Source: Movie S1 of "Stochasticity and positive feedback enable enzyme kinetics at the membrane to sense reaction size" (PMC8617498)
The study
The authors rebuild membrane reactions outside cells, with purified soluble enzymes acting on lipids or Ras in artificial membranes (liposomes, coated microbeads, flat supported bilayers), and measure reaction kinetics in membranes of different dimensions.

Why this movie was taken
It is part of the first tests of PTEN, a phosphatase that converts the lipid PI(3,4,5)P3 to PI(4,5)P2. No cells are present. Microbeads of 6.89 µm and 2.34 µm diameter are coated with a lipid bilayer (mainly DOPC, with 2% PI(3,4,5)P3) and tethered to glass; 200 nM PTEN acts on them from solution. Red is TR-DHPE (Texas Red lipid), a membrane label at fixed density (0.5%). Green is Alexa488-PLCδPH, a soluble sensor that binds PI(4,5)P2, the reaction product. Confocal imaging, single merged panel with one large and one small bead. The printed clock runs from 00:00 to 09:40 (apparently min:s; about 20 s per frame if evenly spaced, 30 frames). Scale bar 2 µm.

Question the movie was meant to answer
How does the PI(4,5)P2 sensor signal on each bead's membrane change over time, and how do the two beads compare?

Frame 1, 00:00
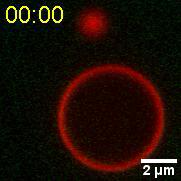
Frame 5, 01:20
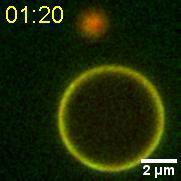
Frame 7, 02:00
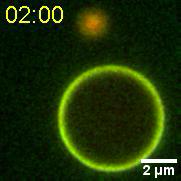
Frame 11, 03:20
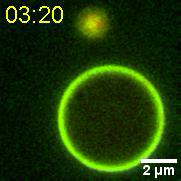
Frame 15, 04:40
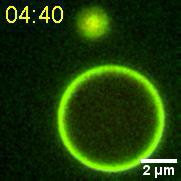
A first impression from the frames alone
The larger membrane converts faster per unit area, by a factor nearer the diameter ratio than the area ratio. Frames: sensor equals Texas Red on the large bead near 01:10 and on the small bead near 02:30. The large bead levels by about 04:00 and the small one by about 05:20-05:40. From the earlier readings, counted from reagent arrival near 00:20, the small bead is about 2.6-fold slower to half plateau and about 2-fold slower to nine tenths. The nominal diameter ratio is 2.9 and the area ratio 8.7. Established: diffusive supply per unit area favours the smaller sphere, so the order is the reverse of a transport limit. Inference: something linked to membrane extent speeds PTEN. Longer rebinding on a larger sphere is a tempting cause, but at equilibrium rebinding slows arrival and escape together and does not raise enzyme density. It would need a non-equilibrium step, such as product-driven activation or retention of PTEN while it stays near the membrane. One bead pair cannot establish a scaling law.

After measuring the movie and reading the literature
Bigger beads are converted faster by PTEN
In the one bead pair filmed, the enzyme PTEN converted the large bead's membrane about twice as fast as the small bead's, an effect the source paper itself reports and explains by product feedback plus chance effects of small enzyme numbers; why the flat membranes in another of its movies slow down so evenly remains untested.

PTEN converts PI(3,4,5)P3 to PI(4,5)P2, and its product helps recruit more PTEN. The movie asks whether two membranes of the same nominal composition but different extent are converted at the same rate.

In the one pair filmed they are not: the large bead leads. The display saturates, so I measured unsaturated flanks. Half-times are 80 and 152 s, and 90% times 185 and 285 s. The small bead is about 1.9-2.2 times slower to half plateau and about 1.6 times slower to 90%. The reader's 2.6 and 2.0 were too high. Gamma, focus drift and red fluctuation do not remove the difference, although the small trace is noisy, the large bead declines late, and the beads are cut at different levels. With two sizes and ratios that change with the measure, "nearer the diameter ratio" is no law.

What the movie cannot test is cause. Only flat membranes bear on it. There, small membranes are slower in 2 of 2 movies where the paper expects it (PTEN 95 against 151 s, PIP5K 100 against 229 s) and not slower in 3 of 3 where it does not. One of those three, PTEN lacking its product-binding domain, is noisy and reversed. SOScat, with reported feedback, shows no effect, so feedback is not sufficient. The reader's inference of a non-equilibrium, product-driven step agrees with the paper; retention near the membrane remains untested.

The source paper reports the bead result in text and Fig. 1D-E: six beads, 80% longer to 95%. It attributes it to discrete enzyme binding weakening positive feedback. The observation is therefore not new.

One question remains. Chance effects should scatter small membranes as well as slow them. In one PTEN movie, 23 corrals are slowed 1.58-fold with 4.9% spread. The simple doubling chain allows under 1% slowing at that spread, and a minimal simulation gives about 1%. PIP5K (2.3-fold, 16%) exceeds the chain too, which may mean the chain is too simple. The authors discuss the narrower experimental spread and say it does not carry the size effect, but their Fig. S13 traces at 0.25 µm² still spread widely. Published fast PTEN dissociation is a further hint under other conditions. I did not run their full model at 25 µm², so this is a question, not a refutation.

Corrals of several sizes, comparing spread with delay, with labelled PTEN and measured PI(3,4,5)P3, would decide.

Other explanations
1. Transport limit: predicts small bead first; observed opposite. 3%.
2. Saturation, gamma, bleaching or focus as sole cause: unsaturated flanks and gamma 0.6-1.5 keep about 2-fold; red and centroids nearly steady. 3%.
3. Optical section (ring versus cap): alters amplitude, not normalised time, if lipids mix fast; ring octants agree. Cap versus equator of the same bead not testable. 5%.
4. Curvature: not separable on beads; flat corrals show the same sign. Sole cause 5%, contributor 15%.
5. Different coating or PI(3,4,5)P3 content between bead stocks: Texas Red does not report PI(3,4,5)P3; not testable here, and n=6 does not remove a bias common to one size. Major contributor 15%.
6. Corral composition or barrier effect: final raw intensity corral/free is 0.73 in S2 (137/187), 0.64 in S4, 0.94 in S8, 1.04 in S10 and 0.82 in S3. Low ratios occur without slowing (S3, S4) and slowing occurs at 0.94 (S8), so brightness does not track the effect. Free bilayer within 6 px of the barrier is not slower (92.8 vs 95.9 s), though lateral mixing could hide local depletion. 15%.
7. Equilibrium rebinding does not raise enzyme density (established). Non-equilibrium retention of PTEN is untested.

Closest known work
PMC8617498 (source; opened): nearest. Same beads, direction, feedback and non-equilibrium ingredients; it adds copy-number stochasticity, which the reader missed. Left as new: nothing in the bead observation; only my comparison of corral spread with mean slowing, not found in the parts read and not decisive.
PMC7048775 (passages opened): single-molecule PTEN on bilayers; product PI(4,5)P2 stabilises binding; dissociation components about 4-34 per second. No membrane-size comparison in passages read. Sub-second binding against a 100 s reaction hints at near-equilibrium binding, where the source says size dependence vanishes, but conditions and construct differ.
PMC5813967 (passages opened): PTEN kinetics and feedback on supported membranes; passages read do not vary membrane size.
PMC4687633 (abstract only): theory of size sensing by clustering in confined membranes; different mechanism.
PMC11480760 (abstract only): questions the origin of SOS feedback; different enzyme.

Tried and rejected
Core intensities: rejected for saturation. Exponential versus autocatalytic fits: autocatalytic fits slightly better but with more parameters; the small bead's residuals are large, so curve shape on beads proves no feedback. Depletion near the barrier: not found in free-bilayer bands. Corral columns in S2: gradient 157 to 146 s towards the free bilayer, too small to explain 151 vs 95 s, but a real non-uniformity (or noise) that I cannot assign. Printed scale: ring radius 51 px and bar 34-36 px give about 5.7-6 µm against nominal 6.89; off-equator section or approximate bar, unresolved. My earlier draft said PIP5K scatter fitted the copy-number mechanism; checked against a check it also exceeds the simple chain, so that was withdrawn. Searches 25-28, 32, 33 found no independent test of the size effect in titles and abstracts.

